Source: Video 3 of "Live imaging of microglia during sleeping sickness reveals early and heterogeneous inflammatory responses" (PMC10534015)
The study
The authors implant a cranial window over the somatosensory cortex of CX3CR1-GFP/+ mice, infect them by intraperitoneal injection with Trypanosoma brucei brucei GVR/35 expressing mCherry, and image the same living, isoflurane-anaesthetised animals by two-photon microscopy over several weeks.

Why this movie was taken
It records the meninges, the layers above the brain tissue, at a single depth 15 µm below the dura mater in an infected mouse 16 days after injection. Green is EGFP expressed from the Cx3cr1 locus, marking immune cells such as macrophages and microglia. Red is the channel for parasite mCherry; the paper does not say what the red or yellow specks in this movie are. Single panel, 49 frames, 1.12 s per frame, with a stated interval of 12.1 s and a total of 10.08 min. No clock is printed. Scale bar 20 µm.

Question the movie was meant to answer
What do the CX3CR1-positive cells in the meninges of an infected mouse look like, and how do they behave over about ten minutes?

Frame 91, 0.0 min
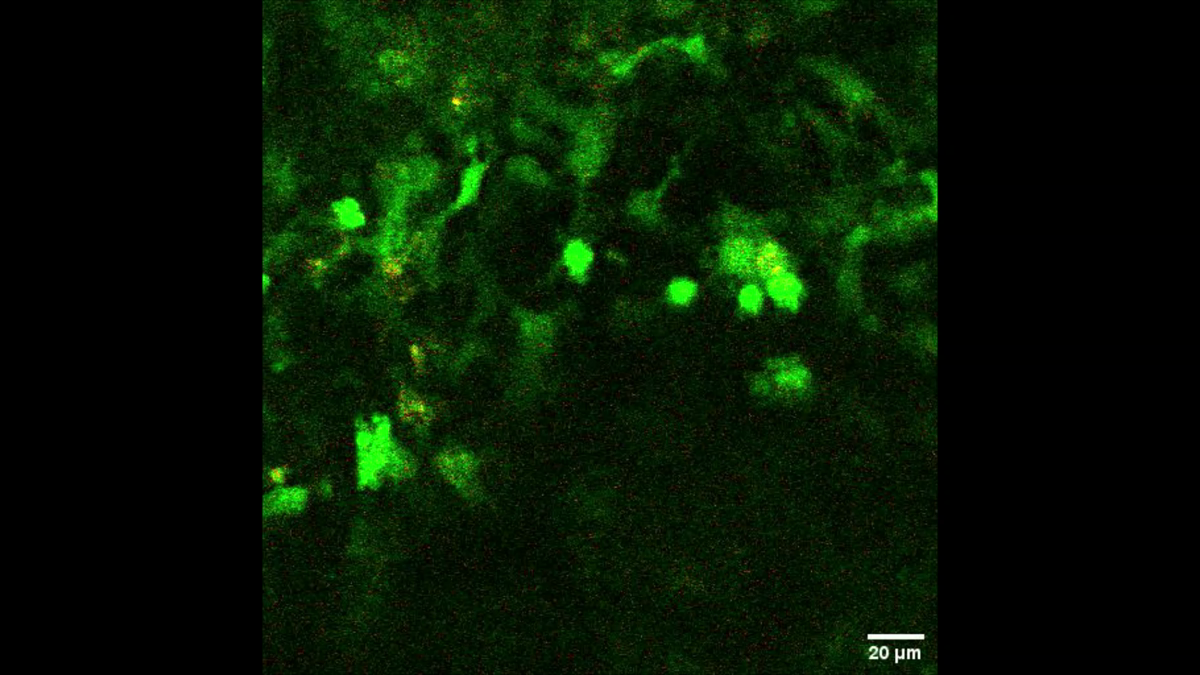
The meninges wrap the brain in a thin, vascularised border tissue. This plane, 15 µm below the dura, lies above the cortex, but without a collagen or vessel label it could be the inner dura or the leptomeninges beneath it. Resident macrophages here normally sample fluid and clear debris along vessels and collagen, while blood monocytes can enter during inflammation. Both express CX3CR1, the fractalkine receptor, so EGFP marks them without telling them apart. In other work with the same parasite strain, extravascular trypanosomes and most infiltrating T cells were found in the dura (PMC4400075); here, at day 16, the movie asks how these cells look and whether they move.

The population is mixed in form. Several strongly EGFP-positive cells are compact and round, about 10 µm across, some clustered together, as expected of recently arrived monocytes or rounded-up macrophages. Others are stretched with a tapering process, like resident macrophages or crawling cells, and one large, ragged-edged body could be a spread macrophage or several cells touching. Fainter, broad profiles are probably cells partly outside the focal plane. None shows the finely branched arbor of resting parenchymal microglia. Small specks with parasite-channel signal lie beside or over some cells; they could be trypanosomes, ingested parasite material or autofluorescent granules. One frame cannot show which cells are motile, or whether infection caused these shapes.

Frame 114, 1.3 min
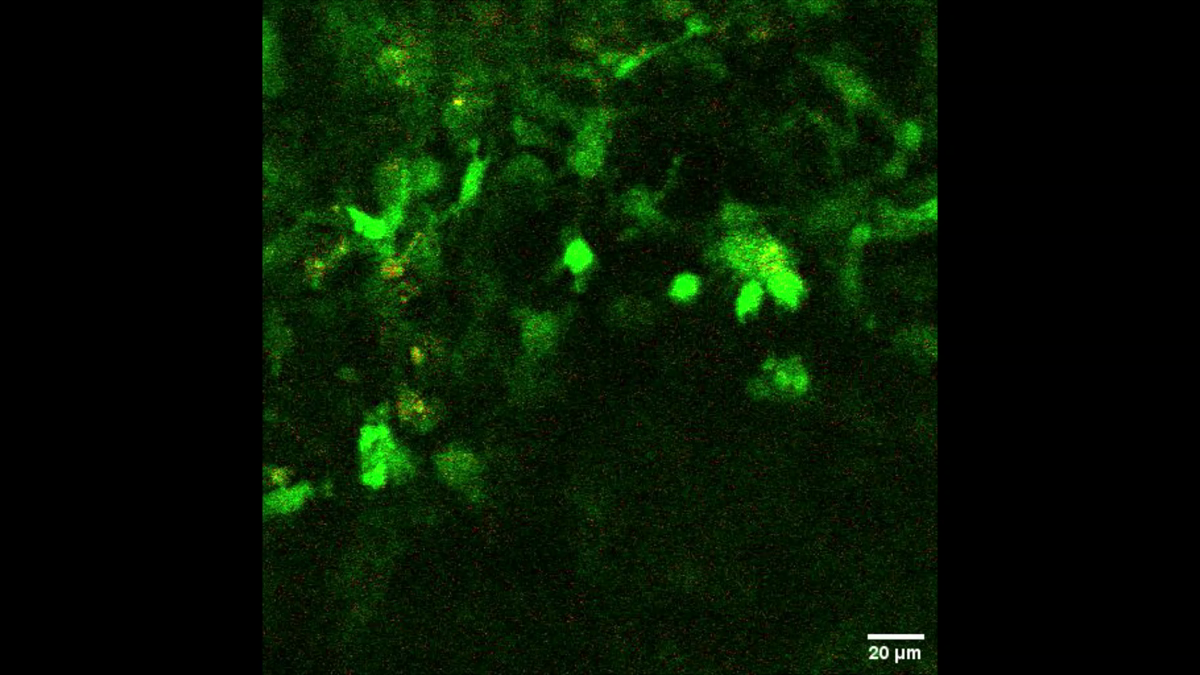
Several EGFP-positive cells are actively crawling. The left crawler, a round cell, polarises, pushing its front toward the neighbouring faint stretched cell while its rear tapers into a tail near its starting point. Its body advances about 8 µm in 1.3 min, roughly 6 µm/min, while the central round cell holds position, so tissue drift cannot explain it. A second cell crawls in from the upper-right edge, covering roughly 15 µm before rounding up, and a round cell at the tip of a long process near the top shifts about 7 µm. Amoeboid motility is the likely mechanism, with actin driving the front and actomyosin contraction later retracting the rear. Such speeds suit recruited leukocytes better than settled macrophages, but do not prove identity.

Other cells change shape without travelling. The small cell at the cluster's edge, its lower middle member, stretches from round to teardrop, and the central round cell puts out a short stub.

Most parasite-channel specks stay in place, favouring ingested material or autofluorescent granules, though trapped parasites remain possible. One object without EGFP-channel signal behaves differently: it appears in the cell-poor tissue at 0.6 min and shifts about 16 µm by 1.1 min as it fades, which fits a motile trypanosome.

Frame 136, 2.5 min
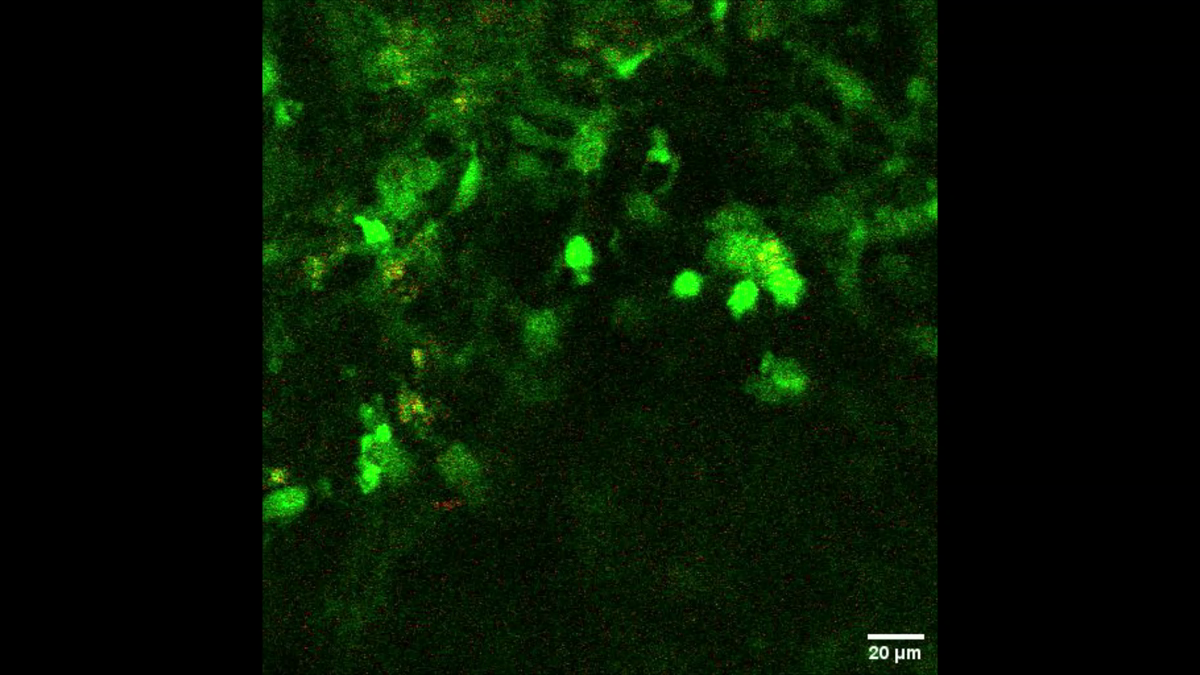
One EGFP-positive cell is emerging beside another and starting to migrate. From about 1.5 min a brighter body rises from the edge of the faint, star-shaped cell above the cluster and by 2.1 min stands clear of it. The faint cell keeps its brightness and the single process it has held since the start, so the newcomer is probably a separate cell arriving from another depth. At 2.3–2.5 min it lies against the tip of that process, and the two outline an unlabelled space about 10 µm wide. This is a brief contact in passing, with no sign that anything is being enclosed. In the cluster, the teardrop cell pushes out a knobbed protrusion and then withdraws it, which suggests probing.

The left crawler retracts its extensions and becomes compact, with little further advance. The round cell near the top moves another 10 µm toward the field's edge while the spindle body at the other end of the thinning process stays anchored; they may be one stretching cell or a crawler leaving a resident's process. The upper-right cell crawls on, about 23 µm from 0.8 to 2.5 min. The ragged lower-left cell resolves into rounded lobes, probably through ruffling or blebbing.

The EGFP-negative parasite-channel object returns by 1.5–1.7 min and then shifts roughly 30 µm by 2.5 min, elongating, as a motile trypanosome would.

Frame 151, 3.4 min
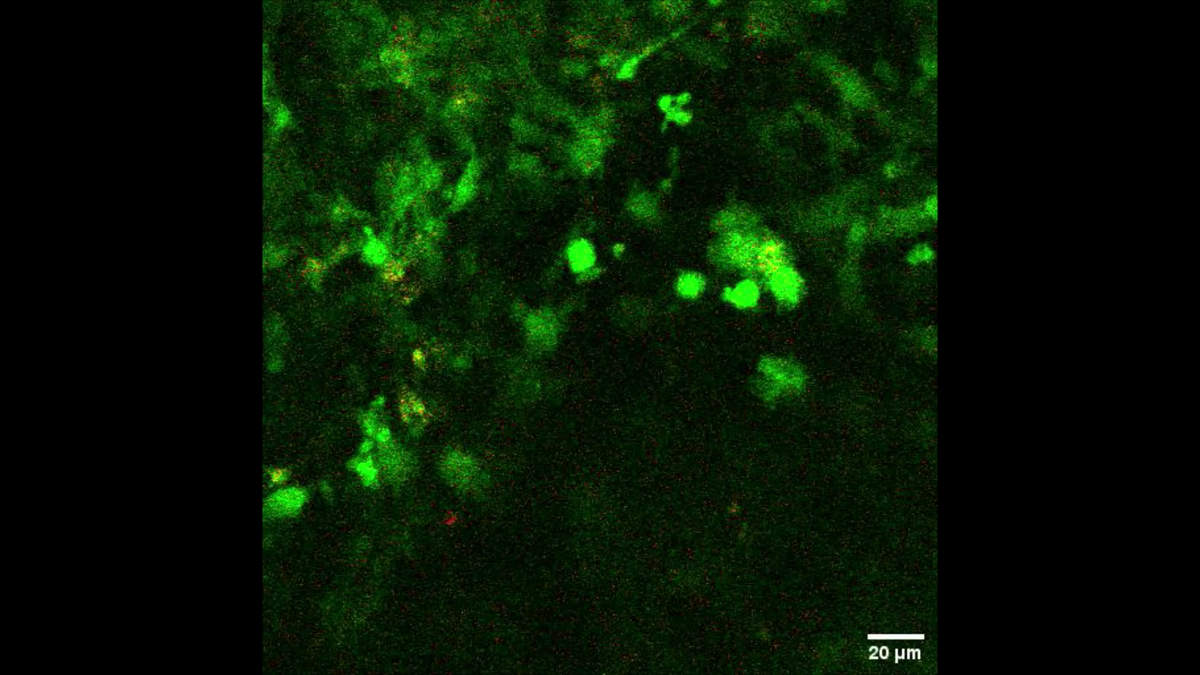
The cell that emerged above the cluster is now migrating freely. It separates from the stationary cell's process by 2.7 min and advances about 12–14 µm by 3.4 min. The strand left behind is that stationary cell's own process, unchanged since the start. The migrating cell's front then divides into several lobes, probably actin-driven protrusions testing different paths.

The left crawler resumes its advance. It stretches by 3.1 min, then rounds up about 7 µm further on with a short tail behind, the extend-and-contract cycle of amoeboid movement. It stops beside stationary parasite-channel specks, though one approach does not show attraction. The teardrop cell rounds up and puts out a knob on another side, while the cluster otherwise holds position. The round cell near the top crosses the field's edge at about 3.1 min, yet the spindle cell keeps its long process, favouring two separate cells. Another compact EGFP-positive cell appears beside the cluster, below a broad EGFP-positive band, at 2.9 min.

The EGFP-negative parasite-channel object disappears, reappears about 16 µm away and returns, changing from elongated to compact. This strengthens the case for a wriggling trypanosome crossing the plane. A second object shows briefly in the cell-poor tissue at 2.9 and 3.4 min, but it carries comparable signal in both channels, so its identity is open. No EGFP-positive cell visibly pursues either.

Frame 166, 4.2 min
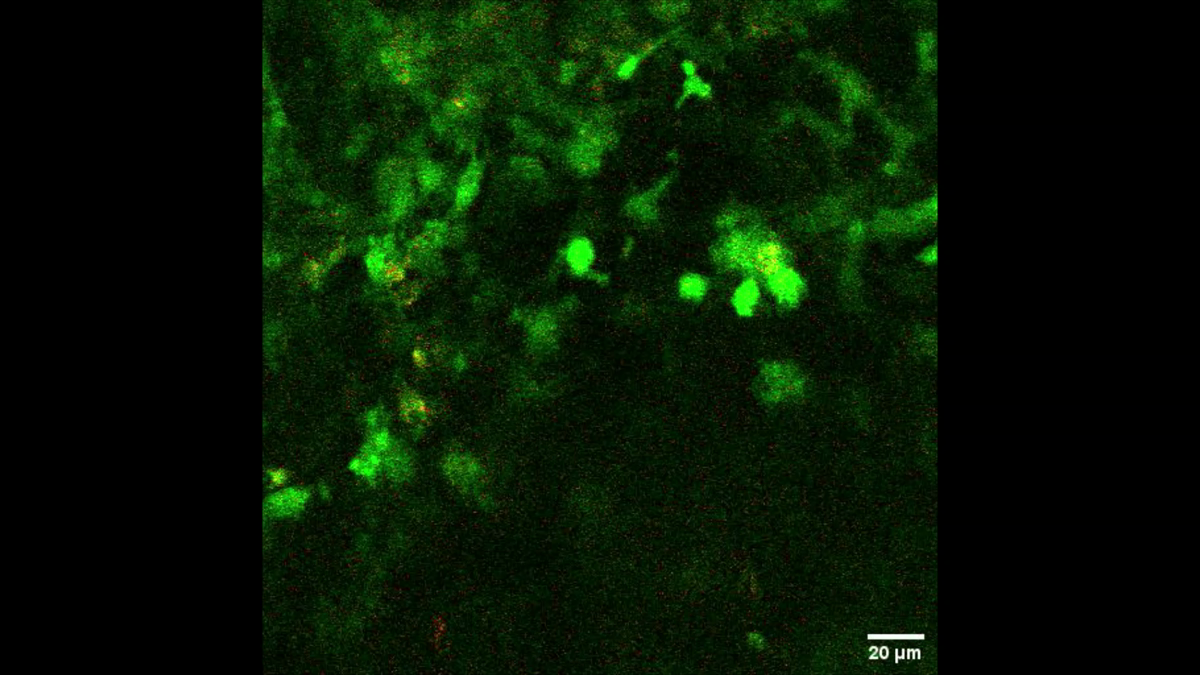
The most motile EGFP-positive cell is consolidating its direction and crawling on. Its competing lobes line up by 3.8 min, merge into a compact body with a thin tail by 4.0 min, then fork again at the front. It gains about 11 µm in 0.8 min, probably by keeping actin protrusion on one side while the rear contracts. The stationary star-shaped cell behind it thickens its own process without moving, consistent with a settled cell probing in place.

The central round cell stays anchored but lengthens its stub into a slender process. The teardrop cell withdraws its knob and elongates away from the cluster. The left crawler spreads against the stationary parasite-channel specks; contact is plausible, uptake unproven. The compact cell beyond the cluster moves slowly out toward the field's edge.

The EGFP-negative parasite-channel object travels about 40 µm, mostly in one direction, and ends as an elongated form about 13 µm long, further supporting a motile trypanosome. The second object, with signal in both channels, is visible again at 4.0–4.2 min, about 110 µm away. No EGFP-positive cell follows either.

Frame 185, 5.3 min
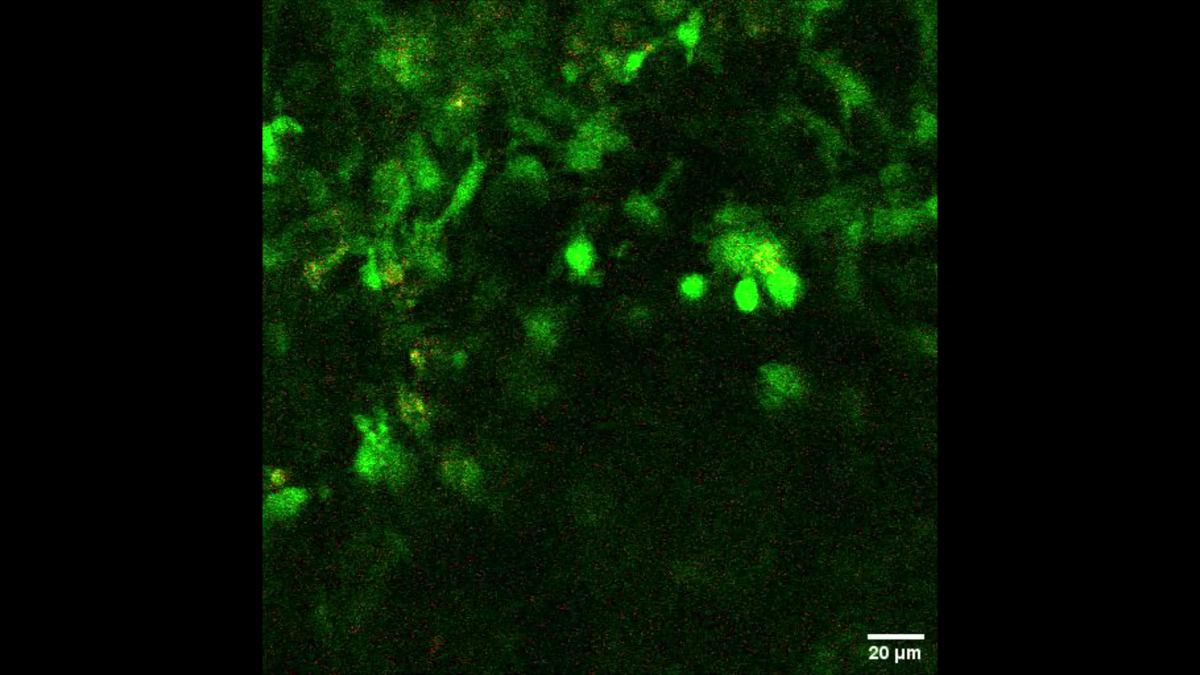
The fastest EGFP-positive cell is migrating persistently. It gives up its forked front by about 4.7 min, becomes compact with a short trailing tail, and advances roughly 18 µm over the interval. It probably suppresses side protrusions, keeping actin growth in front and contraction behind, as in amoeboid migration. A second bright cell enters at the left edge from about 4.6 min and extends a curved arm, a small EGFP-positive profile near the lower edge travels about 25 µm out of view, and another cell appears at the upper-right edge as the compact one near the cluster slips out, so several cells are patrolling.

The spindle cell above the left crawler lengthens and narrows as its lower end extends, either probing or beginning to crawl. The left crawler pulls in from its broad spread to a small body with a thin stalk. This suggests transient contact with the adjacent specks; uptake remains unproven. The central cell shortens its process without moving, and the teardrop cell rounds up within the stable cluster.

The EGFP-negative parasite-channel object reaches the lower edge of the field at 4.4 min and is back by 4.8 min, staying within about 6 µm to 5.3 min. It therefore probably swam out of view and returned, as a wriggling trypanosome could. A fainter EGFP-negative speck flickers near the ragged cell at 4.8 min.

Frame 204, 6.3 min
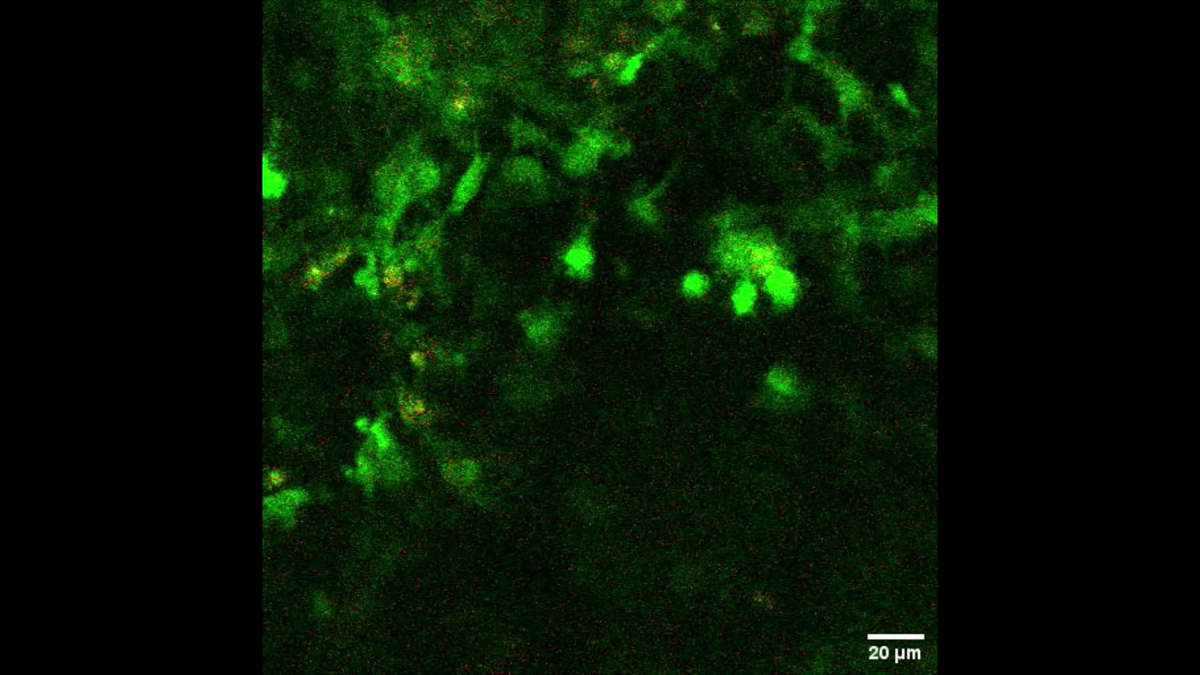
The motile EGFP-positive cells keep patrolling while most of the population probes in place. The fastest cell stretches upward, dims close to the field's upper edge and is gone by about 5.9 min, so its directional run lasts until it leaves the field or sinks from the plane. The cell at the left edge re-polarises instead: its body moves about 13–15 µm away from its curved arm, which trails and is withdrawn by 6.3 min, probably as contraction turns an old front into a rear. Near the upper-right edge, another cell tightens into a small spindle and travels roughly 12 µm, and a further one comes in from the top beside a large stretched cell.

The spindle cell above the left crawler thins its lower process with its body fixed, so probing now fits better than the start of crawling. The left crawler becomes lobed without advancing, the ragged cell extends knobbed lobes, and the central cell puts out a new stub on a different side. The compact cluster stays put.

The EGFP-negative parasite-channel object is seen along the lower edge at 5.5–6.1 min and then leaves the field. The object with signal in both channels reappears in the cell-poor tissue and shifts about 11 µm. Its channel balance resembles the stationary specks more than the EGFP-negative object, so it could be a cell carrying autofluorescent or ingested material as well as a parasite. No EGFP-positive cell approaches either.

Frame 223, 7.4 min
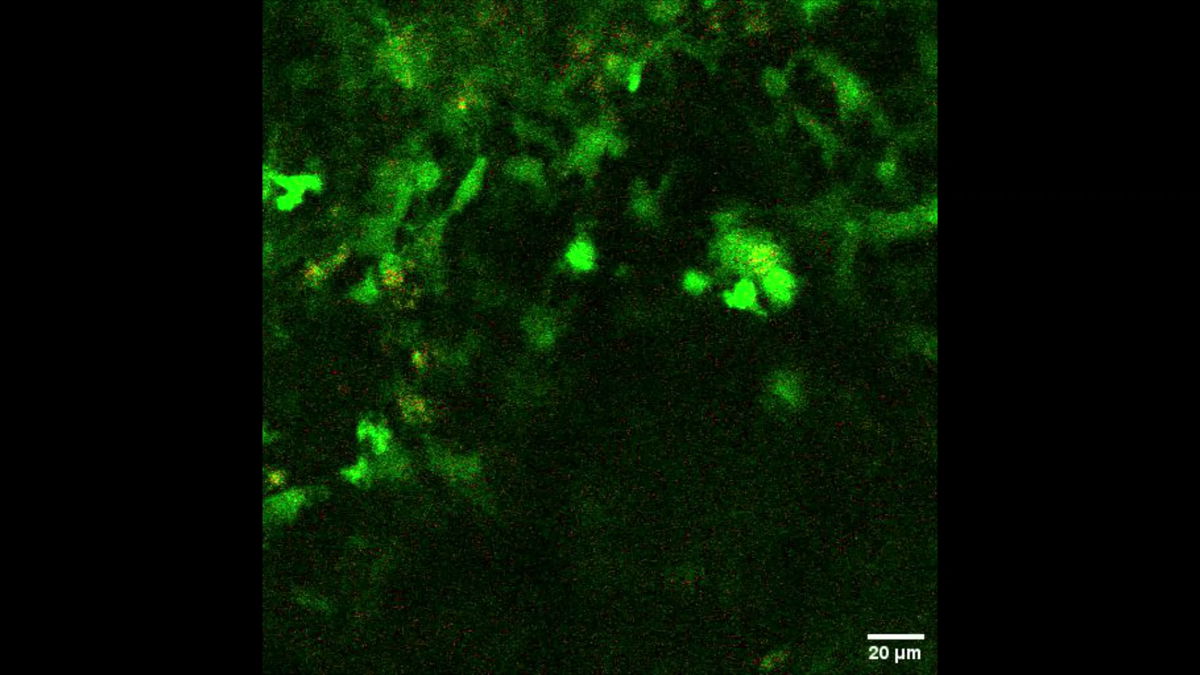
The cell at the left edge is again extending a new front, so its earlier retraction was a change of direction rather than the end of its migration. It pushes a blunt lobe into the field from about 6.7 min, and by 7.4 min its front has gained about 13 µm and forked. Actin growth is probably driving competing protrusions, as in the earlier fast crawler. The cell that came in from the top creeps roughly 15 µm further, past one end of the large stretched upper-right cell, while the small spindle there disappears, probably by leaving the plane.

In the compact cluster, the lower middle cell, the former teardrop, probes again: it grows a point at about 7.1 min, then spreads short arms, one reaching along the neighbouring cell. It repeatedly extends and withdraws without leaving, as a loosely anchored cell would. The ragged lower-left cell gathers its brightest cytoplasm into separate lobes, the upper one curling around a small unlabelled gap; this may be ruffling, and uptake is unproven. The left crawler narrows and then broadens beside the stationary specks without advancing.

The object with signal in both channels moves about 21 µm through the cell-poor tissue to the lower edge, lengthening to about 13 µm. Its movement and shape fit a trypanosome, but the EGFP-channel signal leaves its identity uncertain.

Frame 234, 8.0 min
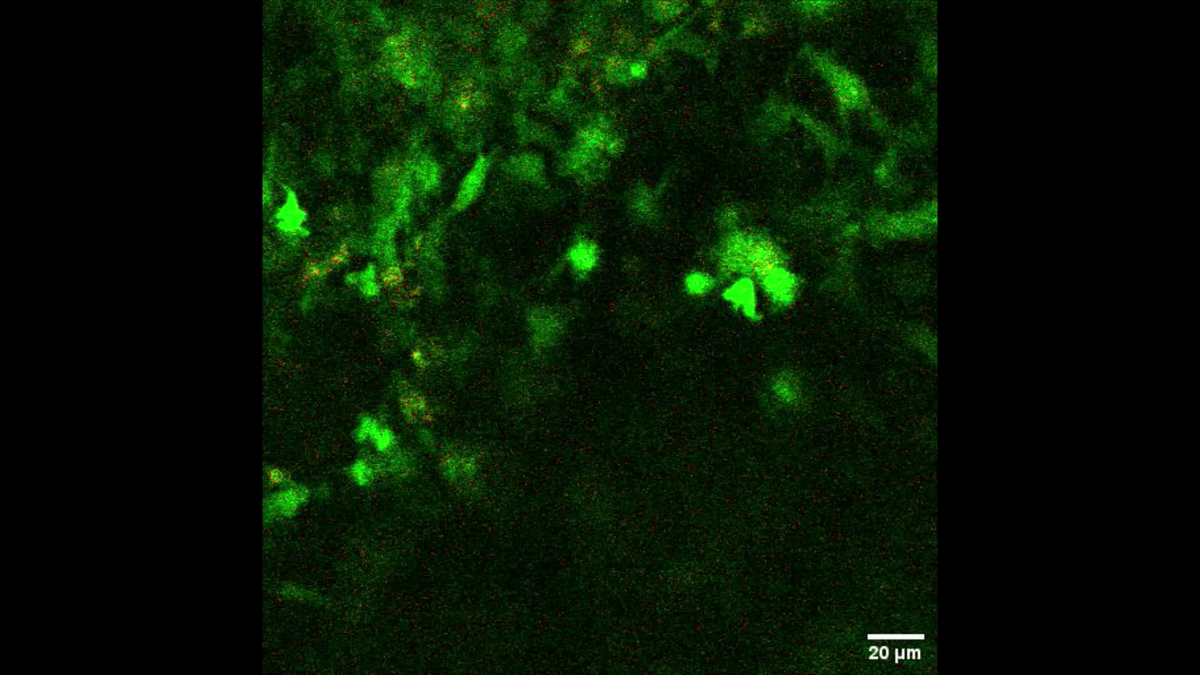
The cell at the left edge abandons its forked front and turns, the second change of direction this cell has made. It retracts the prong that pointed into the field, passes through a spiky, many-pointed shape at about 7.8 min, and by 8.0 min its body has shifted roughly 10 µm toward the stationary specks, trailing a thin spike. Competing actin protrusions probably gave way to one leading side, with the spike as the rear being contracted. One turn toward the specks does not show attraction.

Within the cluster, the lower middle cell withdraws the arm that lay along its neighbour and becomes wedge-shaped with a single point, opening a gap between them, so that contact was transient. The left crawler remains in place, briefly branching beside the specks. The ragged cell's upper lobe fills in its small gap without visible parasite-channel signal inside, which favours ruffling over uptake.

The object with signal in both channels slips over the lower edge of the field by about 7.8 min. At the left edge, below the specks, faint EGFP-negative parasite-channel signal appears at 7.6 min and again, slightly further in, at 8.0 min; it may be another trypanosome entering.

